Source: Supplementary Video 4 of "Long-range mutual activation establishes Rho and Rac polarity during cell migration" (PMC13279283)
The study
The authors combine optogenetics, mechanical manipulation of cells and mathematical modelling to ask how the GTPases Rac and Rho are positioned in cells, mainly in neutrophil-like human HL-60 cells.

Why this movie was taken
Micropipette aspiration is used as a mechanical way to raise membrane tension, without light activation of Rac. One unpolarized HL-60 cell is filmed by confocal microscopy before and during aspiration, applied by hand. The same cell is shown twice. Left, blue: AnillinRBD, a biosensor that binds active Rho (preferentially RhoA). Right, grey to black on white: CellMask, a plasma membrane dye. The pair of thin lines drawn on the right appears to outline the pipette, and the arrow added later appears to mark the direction of suction; neither is labelled. The printed clock runs from 0 to 61 s; the moment aspiration starts is not printed in the frames seen. Scale bar 10 µm.

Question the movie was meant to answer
Does the Rho biosensor signal change when the cell is aspirated and, if so, where and when?

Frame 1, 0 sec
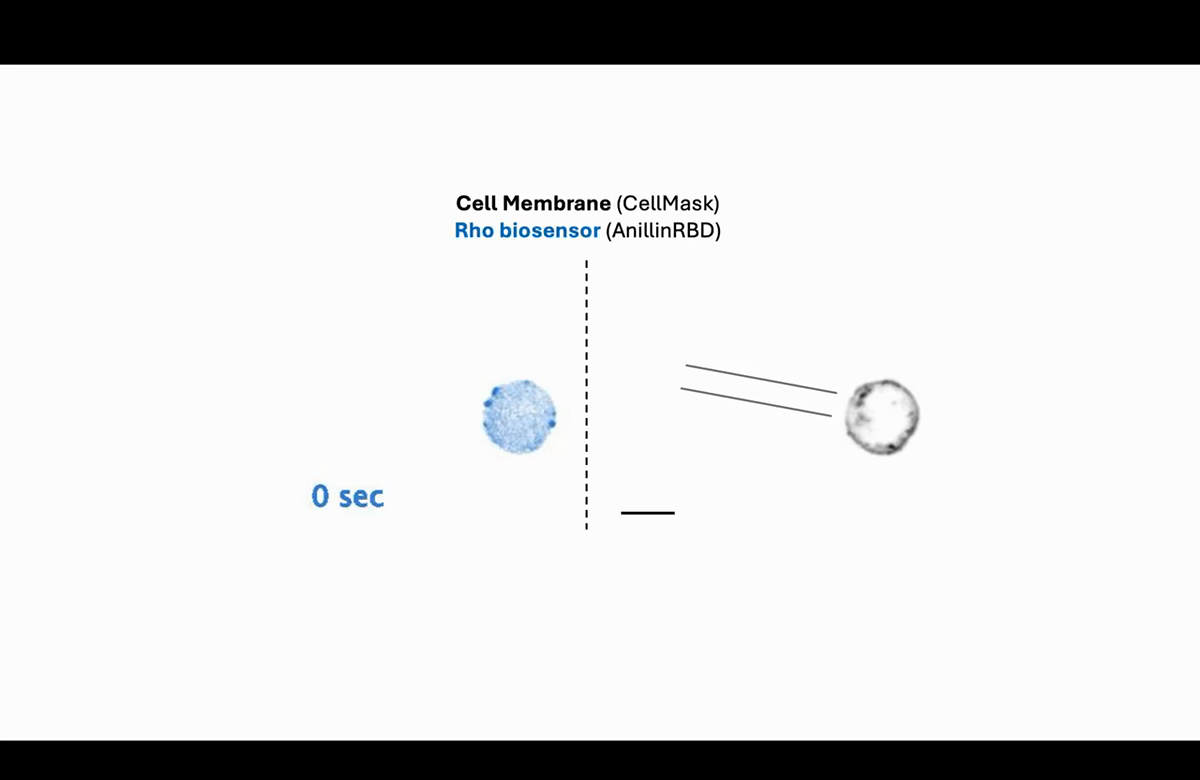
The cell is at rest, and its Rho activity shows no single dominant pole. This neutrophil-like HL-60 cell is round, about 14 µm across, with neither a leading edge nor a tail. RhoA cycles between an inactive GDP-bound form and an active GTP-bound form at the plasma membrane, where it drives actomyosin contraction through ROCK and myosin II; in migrating neutrophils this sets up the contractile rear, while Rac drives actin-based protrusion at the front. AnillinRBD binds active Rho, so it should leave the cytosol and gather wherever Rho is switched on at the membrane. Here most of the sensor is spread through the cell body, with only a few small patches at the edge, some on the side facing the pipette and at least one opposite, suggesting low, scattered Rho activity.

CellMask marks a closed but uneven membrane rim, with denser spots that are probably folds or internalised dye. Such folds could serve as a membrane reserve when the surface is pulled. The pipette mouth, roughly 4–5 µm wide, lies beside the cell, and no membrane has entered it. Suction should raise membrane tension without activating Rac by light, testing whether mechanics alone can engage Rho, and whether near the pull or far from it.

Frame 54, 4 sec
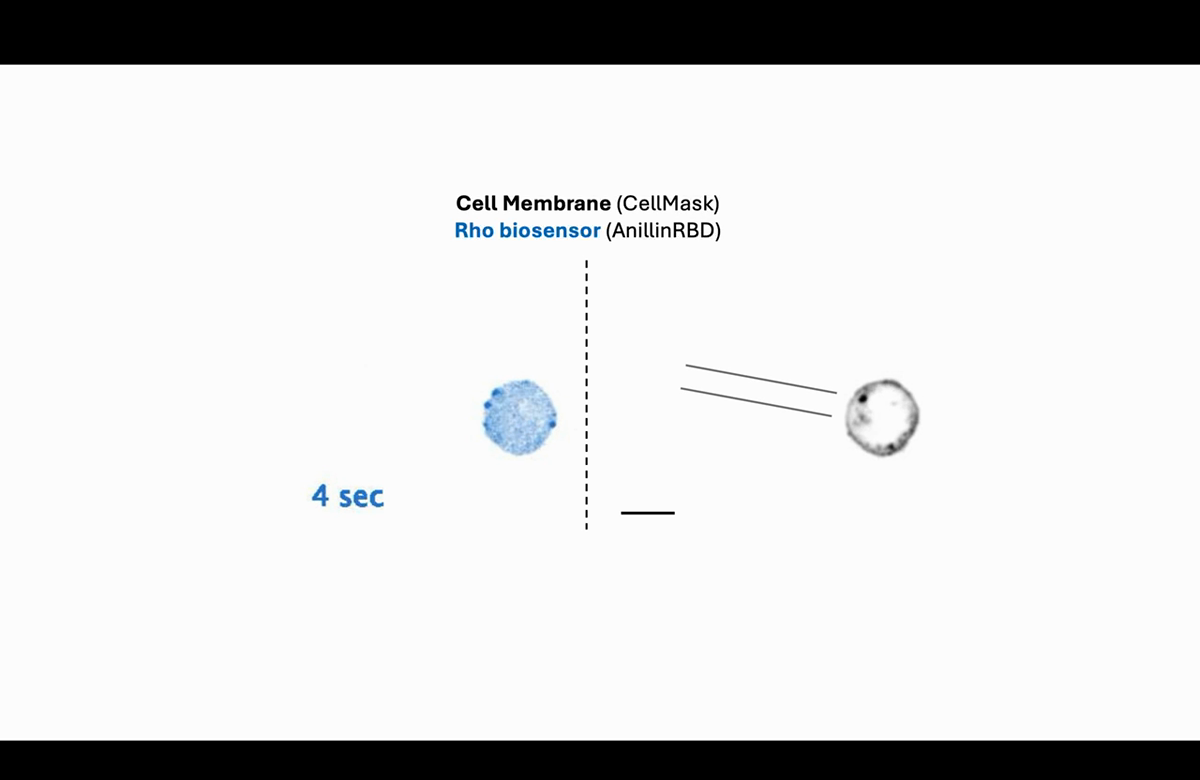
The cell is still in its resting state. It stays round, no membrane has entered the pipette, and its Rho activity remains low and unpolarized. AnillinRBD is still mostly spread through the cell body, and its few edge patches persist on both the pipette-facing and opposite sides over these 4 s. Persistence on both sides suggests small, local Rho-active sites rather than a contractile rear beginning to form.

The membrane does rearrange locally: near the pipette-facing edge, a loose CellMask-rich cluster becomes one compact, denser spot just inside the rim. This is probably a fold or internalised membrane gathering or drifting into the focal plane, and without a change in cell outline it is not evidence of suction. A sensor patch lies close to this spot, so part of that patch's signal could come from extra folded membrane rather than more active Rho per unit area. These seconds give a baseline for judging any later response.

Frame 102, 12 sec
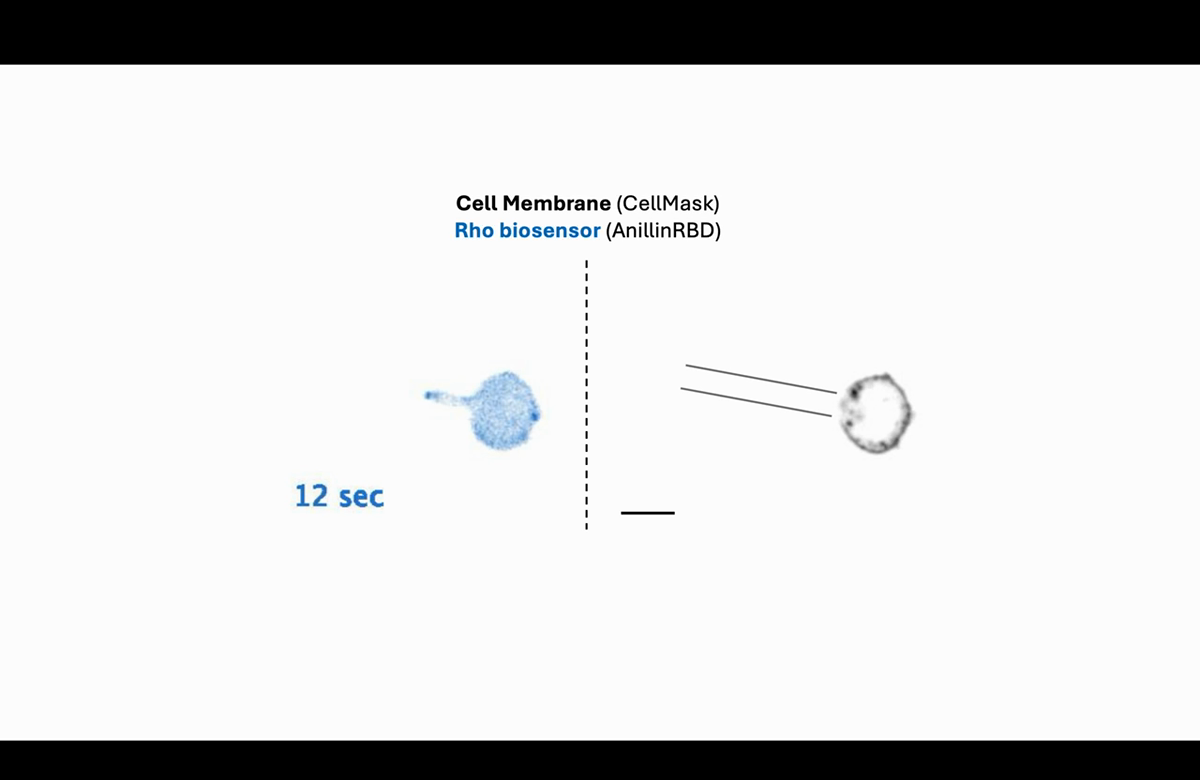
Aspiration has now begun: at about 11 to 12 s the cell surface gives way at the pipette, and within roughly a second a tongue of cytoplasm 8 to 9 µm long enters it, after a rest in which the shape had barely changed. The speed and direction point to passive flow under suction rather than Rac-driven protrusion. The tongue is visible only with AnillinRBD; CellMask shows the body pulled slightly toward the mouth, with a fainter, ragged rim there. The two channels were probably captured in sequence during fast movement, so they cannot be matched point for point.

Rho has not clearly responded yet. The sensor remains diffuse in the body, and the patch opposite the pipette persists from baseline. The pipette-facing patches have left the body edge while a dense spot sits at the tongue tip, so an existing patch was probably carried inward, though new local Rho activation is possible. Membrane tension should be rising as the surface is drawn in, but it is not measured here.

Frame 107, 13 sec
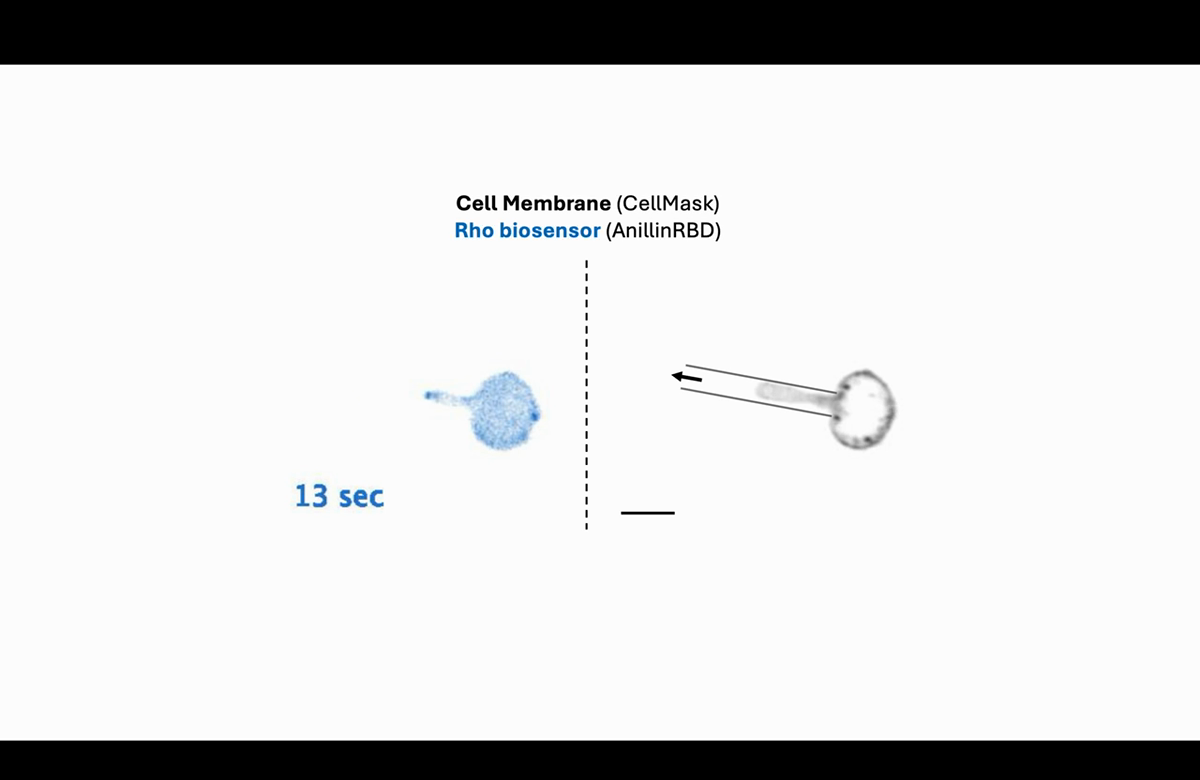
The plasma membrane is now clearly drawn into the pipette along with the cytoplasm: CellMask shows a tongue about 15 µm long, while the body shifts roughly 2–3 µm against the mouth and flattens slightly. This confirms that the tongue seen earlier with AnillinRBD is membrane-bound. Bilayers generally stretch only a few percent before rupturing, so most of the new surface must come from unfolding reserves or membrane flowing out of the body. The tongue's fainter CellMask signal fits smoothed-out membrane, though focus or blur during fast motion could also dim it. Dense spots remain at both sides of the mouth, so not all local folds or internalised membrane have been drawn in.

Rho's response cannot be judged over this second. The AnillinRBD image is essentially unchanged, with its shorter tongue of about 9 µm, so it probably records an earlier moment than this CellMask image. The persistent patch opposite the pipette is therefore not evidence of a response or of its absence.

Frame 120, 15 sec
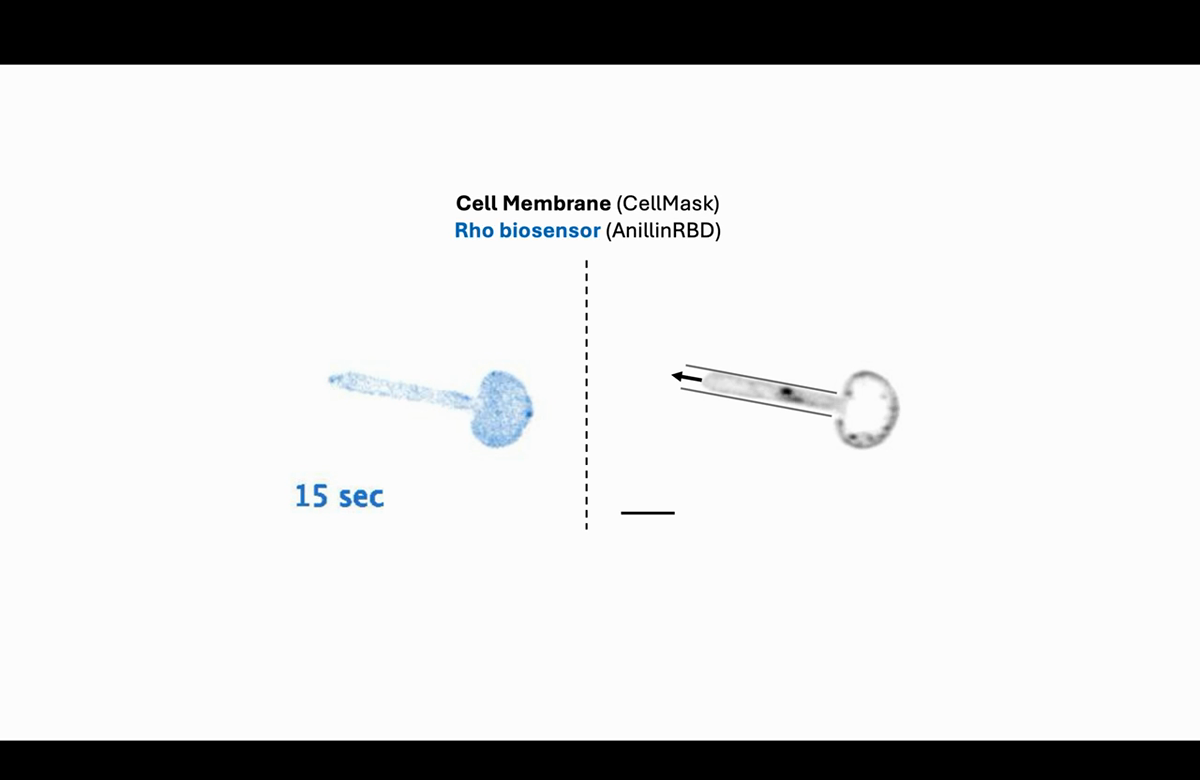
Suction keeps drawing cell material inward, but the flow is slowing. The CellMask-lined tongue lengthens from about 15 to 22 and then 25 µm, while the sensor-filled body narrows and dimples at the mouth. AnillinRBD now shows a tongue of similar length, so the earlier mismatch was probably a timing lag. If roughly cylindrical, this tongue carries about half the resting cell's smooth-sphere area but only a fifth of its volume, so the cell must be spending folded membrane. Slowing could reflect shrinking reserves, rising membrane and cortical tension, or easing of the hand-applied suction. A dense CellMask spot moves inward at about the tip's pace, suggesting a fold or organelle carried by the flow.

Rho shows no clear new activation. The tip patch travels with the tongue but fades, favouring transport of existing signal, and the patch opposite the pipette persists, slightly weaker, without spreading. Any Rho response therefore appears to lag the deformation.

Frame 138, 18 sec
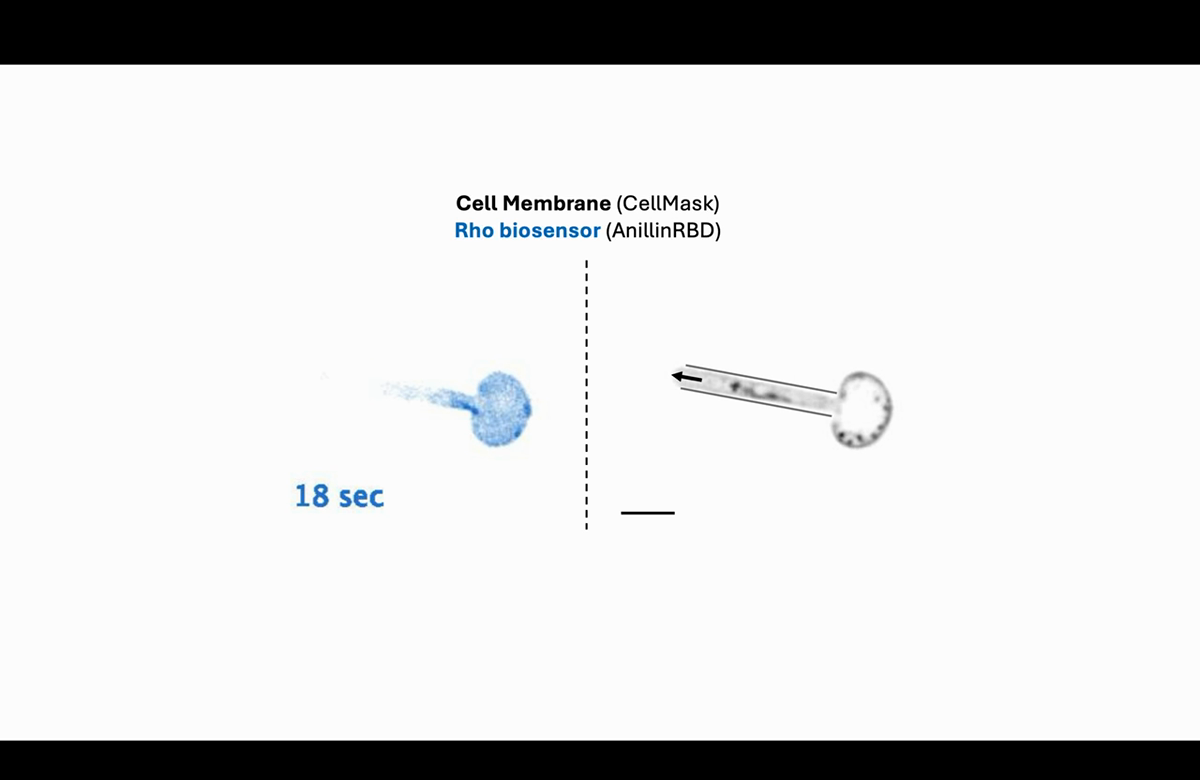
A sensor streak appears along the proximal tongue and neck at 18 s, several seconds after the surface first gave way, and is the only candidate here for new Rho activity. The patches on the far side of the body also look stronger than at 17 s, but the interior rises by about a quarter in the same second and returns to roughly its resting level. The far edge therefore gains little relative to the cytosol, as expected if a dimmed, slightly defocused cell came back into focus. The distal tongue nearly loses its sensor signal at the same moment, which also fits a focus shift, so persistence will be the test of any response.

The distal loss is not retraction: CellMask still lines a tongue that has grown to about 30 µm, its advance slowing from about 3 µm per second to nearer 2. The dense CellMask cluster moves inward about 9 µm, faster than the tip, and strings out, suggesting cytoplasmic flow shears internal membrane while the tip meets growing resistance. The sensor patch at the tip remained visible through 17 s, so its earlier fading was not steady.

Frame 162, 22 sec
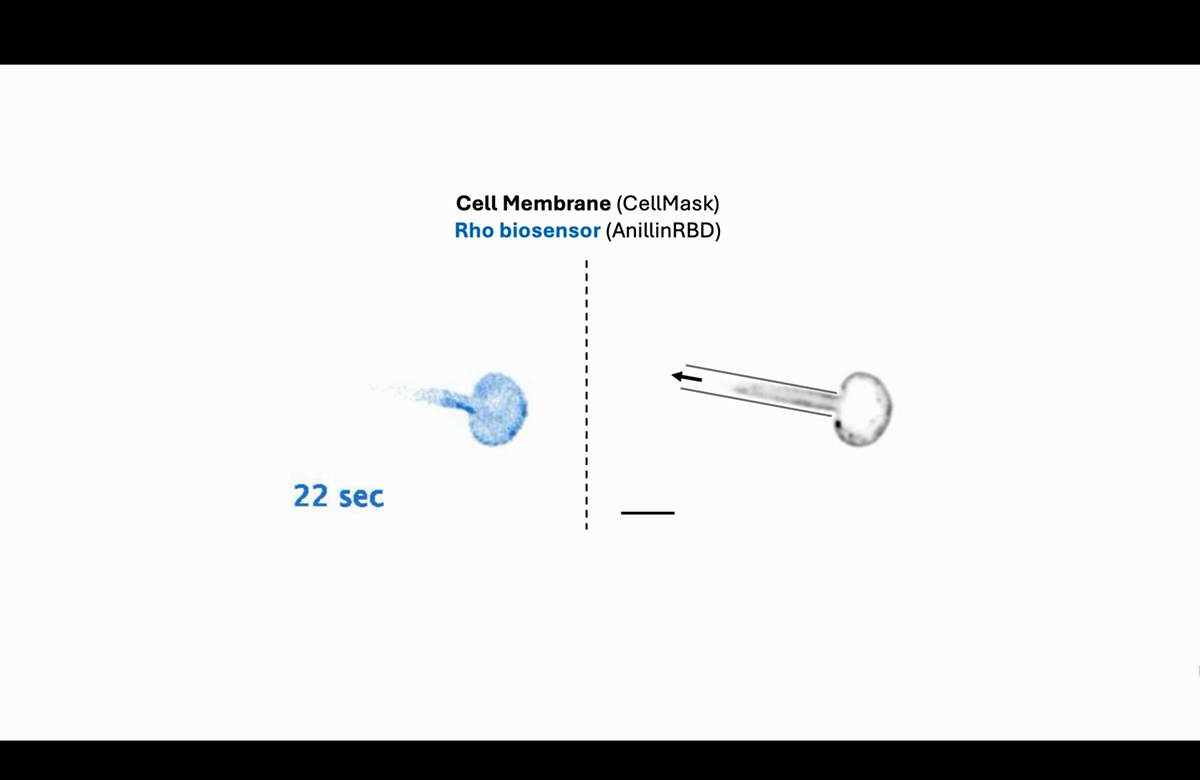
The neck keeps its sensor enrichment through 22 s, so the change at 18 s was not a single-frame flicker, while the far side of the body still wavers. AnillinRBD runs as a streak along one wall of the proximal tongue, and two patches sit on the far edge, weaker at 21 s and stronger again at 22 s. The far patches have no comparably dense CellMask beneath them, and the dense CellMask spot at the mouth's shoulder has no matching sensor peak, so folded membrane explains the body pattern poorly. The neck streak is less secure, since CellMask is also denser along that wall. Some Rho activation on both sides is plausible, though the far side already carried a patch at rest.

Within a second CellMask loses the distal tongue, shortening its visible length from about 30 to 18–20 µm while resolving the neck's two walls. AnillinRBD lost distal signal one image earlier, so both probably record the same focal shift. A fainter membrane spot remains 16–17 µm along the tongue, within about 2 µm of where the dense cluster lay, so a large recoil is unlikely. The body neither rounds up nor visibly empties, suggesting that suction and cell resistance are near balance.

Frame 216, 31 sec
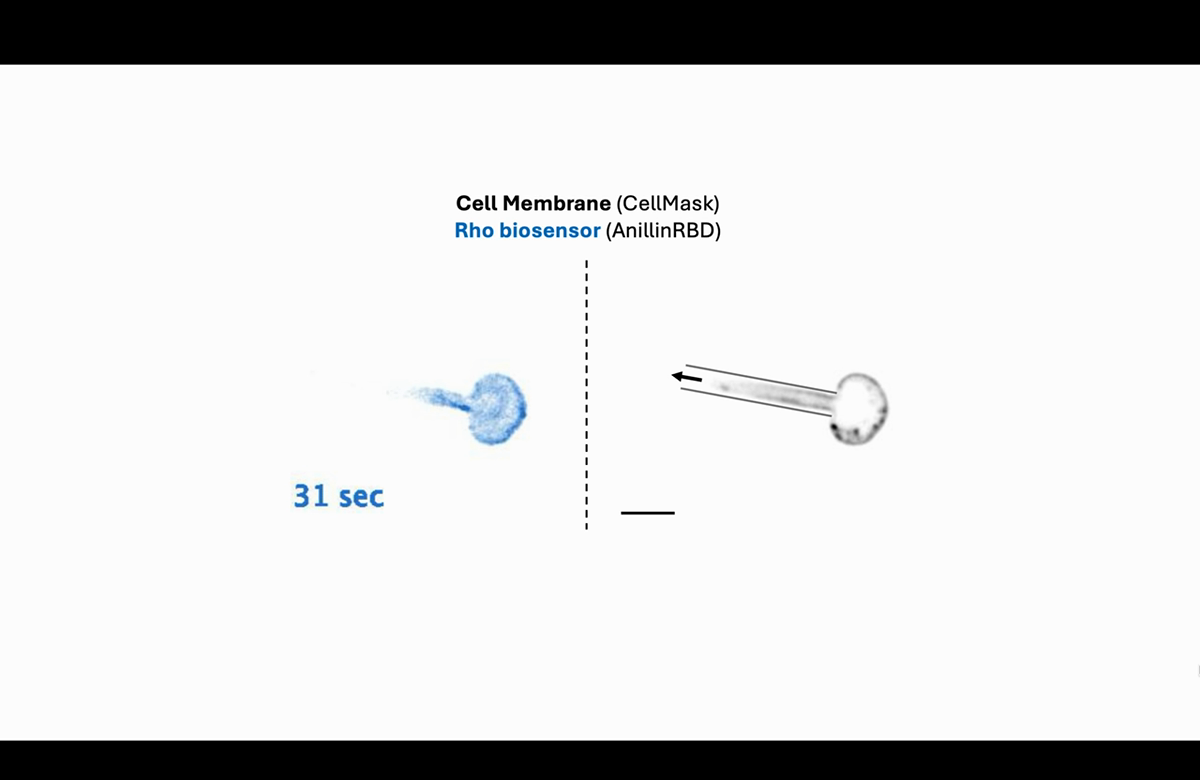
Rho activity is now concentrating at the far side of the cell body, opposite the pull. From about 23 s the sensor between and around the two far patches fills in and climbs steadily relative to the interior, and by 28 to 31 s it lines much of this edge, while AnillinRBD remains enriched at the neck and proximal tongue. The interior stays level, so this is not a change of focus or brightness across the whole cell, and it strengthens the case for sensor recruitment to distant cortex. CellMask spots also darken along parts of the far rim, however, so folded membrane could contribute to some patches. Transmission of tension through membrane and cortex, activating Rho GEFs, is a plausible but unseen cause.

The membrane spot that marks the visible end of the tongue creeps about 3 µm deeper, far slower than the initial flow, while the body's cross-section shrinks by several percent. The balance suggested earlier is therefore a slow yielding, with cell material still passing into the pipette. Several CellMask-rich spots gather on one side of the body near the mouth, probably folds or internal membrane, showing that not all potential reserve has flattened.

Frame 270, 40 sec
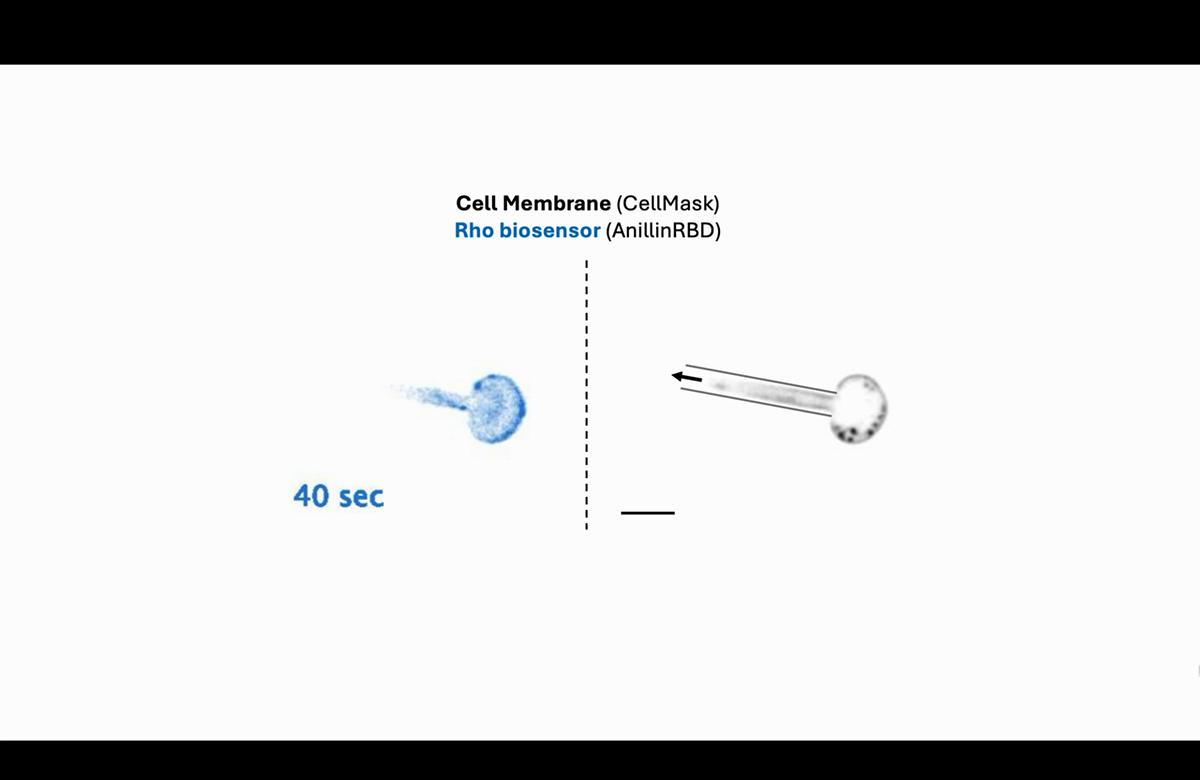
Rho activity now appears at a second site in the body cortex: from about 35 s AnillinRBD builds at one shoulder beside the pipette mouth, where it had been weak, and by 40 s this patch is as clear as parts of the far edge. The shoulder's CellMask is faint and slightly fading, so extra membrane cannot account for the patch. The opposite shoulder, where dense CellMask spots cluster, stays poor in sensor. The far edge meanwhile holds its level, well over 10 s after its build-up began. Later recruitment at a new place, with little flow to carry sensor there, fits cortical signalling and shows that the response is not confined to the pole farthest from the pull. The proximal tongue still holds nearly as much sensor as at 31 s.

The cell yields more slowly but has not stalled. The membrane spot in the tongue moves less than 1 µm deeper and the body's cross-section shrinks a few percent. Stronger Rho-driven actomyosin contraction could help resist suction, but myosin is not imaged and the hand-applied pressure may have changed. CellMask spots along part of the far rim partly overlap the Rho-rich edge, so extra membrane may still add to its signal there.

